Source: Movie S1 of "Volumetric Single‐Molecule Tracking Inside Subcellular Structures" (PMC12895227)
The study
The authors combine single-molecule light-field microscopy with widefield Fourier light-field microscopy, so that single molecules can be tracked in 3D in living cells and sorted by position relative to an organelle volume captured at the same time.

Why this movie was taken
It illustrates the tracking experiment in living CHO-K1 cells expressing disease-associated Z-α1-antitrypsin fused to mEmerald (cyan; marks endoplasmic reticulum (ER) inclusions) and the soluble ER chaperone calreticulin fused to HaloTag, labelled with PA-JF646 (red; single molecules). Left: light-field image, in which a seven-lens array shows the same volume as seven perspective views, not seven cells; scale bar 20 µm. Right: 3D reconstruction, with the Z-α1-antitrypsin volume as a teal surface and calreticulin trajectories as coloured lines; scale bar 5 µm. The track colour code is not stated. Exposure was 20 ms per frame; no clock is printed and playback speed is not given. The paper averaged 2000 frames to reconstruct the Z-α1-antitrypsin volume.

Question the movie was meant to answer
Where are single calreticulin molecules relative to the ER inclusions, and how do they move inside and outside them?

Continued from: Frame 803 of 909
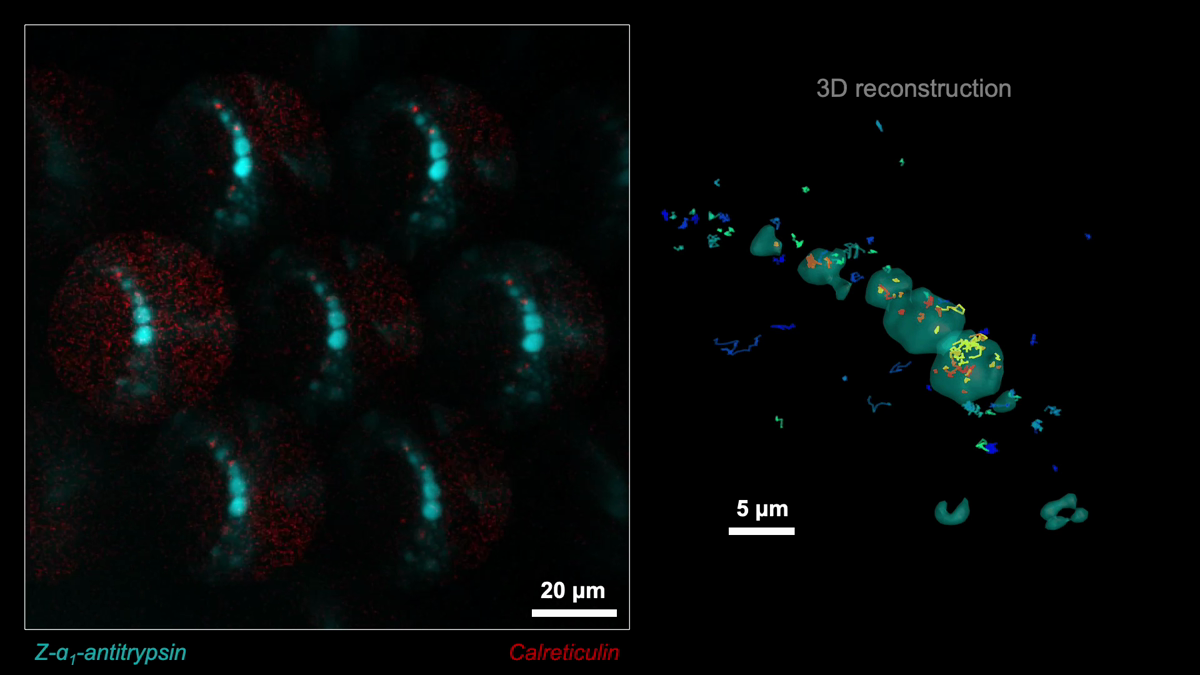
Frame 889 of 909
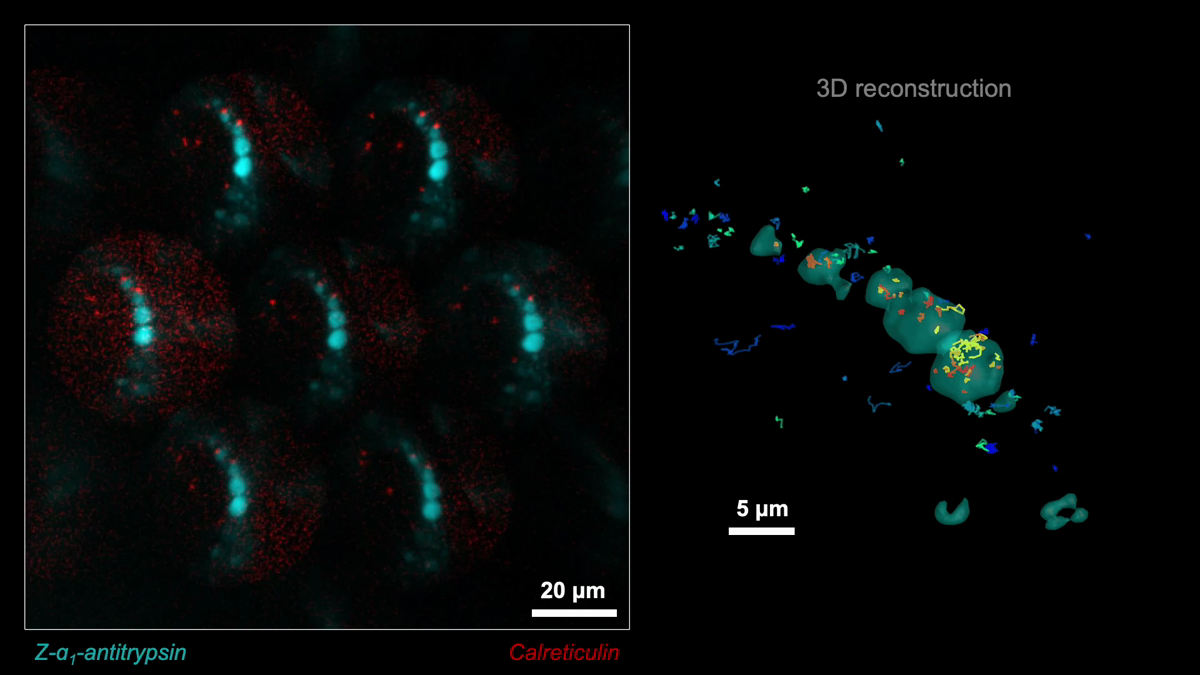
Calreticulin goes on visiting both the store and the ER around it, but the track map stops recording this. A few last steps are added early, over the largest body and beside its small neighbour, and then nothing changes while raw molecules keep appearing. The reconstruction has simply ended, so its stillness says nothing about fewer visits, and missing tracks cannot show whether spots are linked.

The raw signal carries the biology here. Calreticulin stayed on the thinnest inclusion for about the first half of the interval, with separate spots lighting just beyond it, then went dark there. Signal next rose over the largest body, then strongly over the smallest large body, where it lasted for a run of frames. This is probably different molecules lighting up in turn; chaperone travelling along the chain cannot be excluded, but no spot was seen to cross between bodies.

Calreticulin also appeared just beside the largest body. By the end, a bright spot lay more than 10 µm inside the curve. It hardly moved, and it shifts strongly against the inclusions between perspectives, so it lies at a different depth, probably in ER above or below the nucleus that is too dim in Z-α1-antitrypsin to be drawn. The inclusions remained in place.

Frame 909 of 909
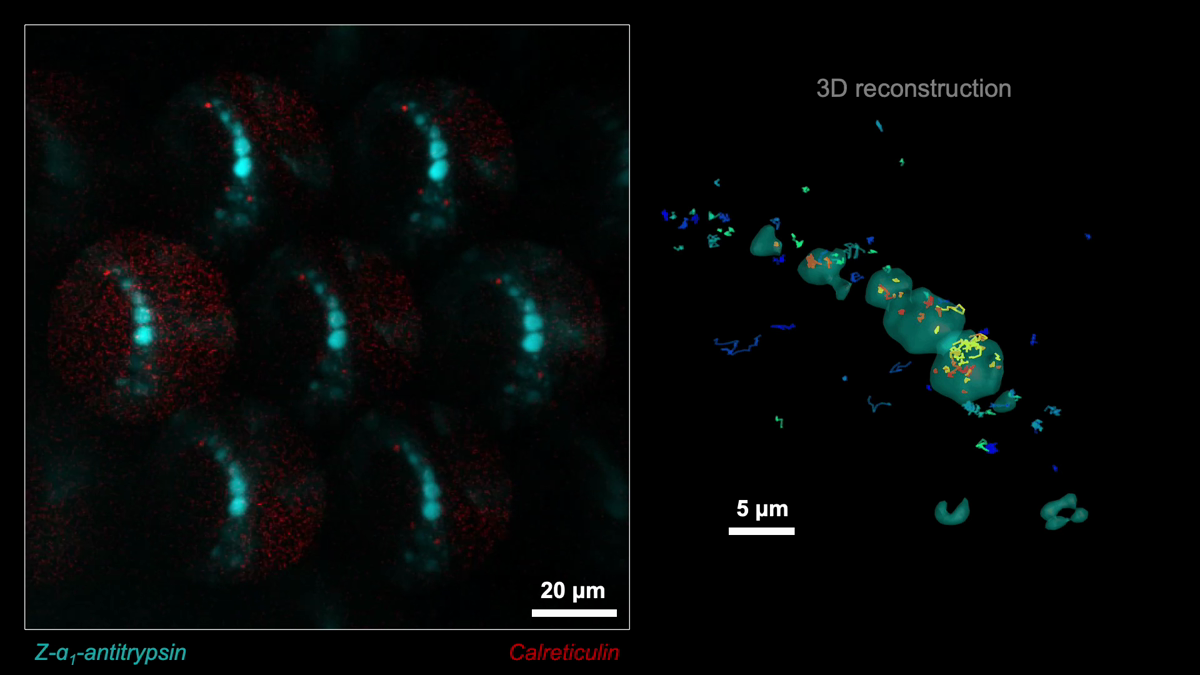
Calreticulin is still sampling the store and the surrounding ER as the movie ends, although the track map adds nothing and can no longer tell us about these molecules. Inside the curve, the calreticulin signal brightened, then was gone a few frames later while its position hardly changed. That suggests a brief burst of emission ended by bleaching or departure. Signal then rose at the concave edge of the largest body, later over its large neighbour, and finally at the thin end and in the dim zone leading to the peripheral puncta. Different molecules probably lit up in turn.

Tracks drawn over the bodies are mostly in a different set of shades from those outside, and nearly all paths in those shades fall on the drawn surface, while some paths in the other shades cross it too. That is what 3D inside/outside sorting would give, with the second group passing in front of or behind the bodies. The code is unstated, though, and sorting by position alone would not prove slower diffusion. From other work, confinement by immobile polymer is the expected reason for slow calreticulin in such inclusions (PMC8993113), but this movie best supports access to a store that kept its arrangement.

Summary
CHO-K1 cells make Z-α1-antitrypsin in the ER, where it is known to misfold and polymerise into inclusions, while calreticulin retains immature glycoproteins. Here the inclusions were already mature at frame 229: a curved chain of bodies up to about 5–6 µm across, plus a dim granular zone leading to peripheral puncta. They kept their arrangement to frame 909. Few tracks existed at frame 229. By 487, paths lay over all three large bodies and the slender ones, along the margin of one large body, and in surrounding regions too dim to be drawn. The widest spanned about 3 µm, at the large-inclusion junction (where several paths overlap by 401) and inside the chain's curve (487, nearly 4 µm by 551). Visits over the largest body built into a dense cluster and a second patch by 717. The track map stops changing at about frame 815 while raw calreticulin spots continue, so that is an end of the reconstruction, not of the visits. Raw signal repeatedly flared and faded, probably from dye activation and bleaching, and it does not keep step with the drawn tracks. Frame numbers are the only secure times; elapsed time is unknown.

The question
Partly answered. Calreticulin is found both at the inclusions and micrometres away from them (frames 229, 487, 569, 889). Raw spots over the bodies shift very little against them between the seven perspectives, so they lie near the bodies' own depth; access is well supported, though ER wrapped closely around a body cannot be excluded. Most tracks over the bodies are compact, especially on the largest (803), but the junction path (315) and margin path (401) show that some molecules there remain mobile. Outside, wide paths inside the curve (487) coexist with many compact ones (569, 803), and single drawn steps are about as long over the bodies as outside them (roughly 0.2 µm in projection). Slower motion inside is therefore plausible but not shown here. In CHO-K1 inclusions with immobile polymer, bleaching recovery has shown slowed calreticulin, attributed to confinement rather than client binding (PMC8993113). The shades differ over the bodies and may encode the authors' 3D sorting, but the code is unstated.

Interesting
First, calreticulin visits are uneven. The largest body carries dense tracks by frame 803 and gave about three times as many raw detections as its similarly large neighbour, while the thinnest inclusion stayed lit almost continuously from about 690 to 850. Inclusions may differ in age, packing or how firmly they hold chaperone. Confidence is low to moderate, since activation and detection vary across depth. Mapping an inert ER-lumen HaloTag under identical activation, alongside polymer-specific antibody staining, would test this.

Second, many short tracks gather beyond the chain's thin end by 487 and persist at 803, where no inclusion is drawn but the raw image holds faint Z-α1-antitrypsin. This could be ER sheet, an exit-site region or small deposits. The cluster is clear; its identity is uncertain. Co-image an ER membrane marker and Sec16.

Third, most raw calreticulin spots inside the curve (427, 657, 751, 891) shift the same way between perspectives, so they lie to one side of the inclusions in depth. That fits ER passing over or under a nucleus cradled by the chain, and the wide paths drawn there may be in it. Confidence is good for the depth difference, low for the nucleus. Labelling DNA and an ER membrane would decide.

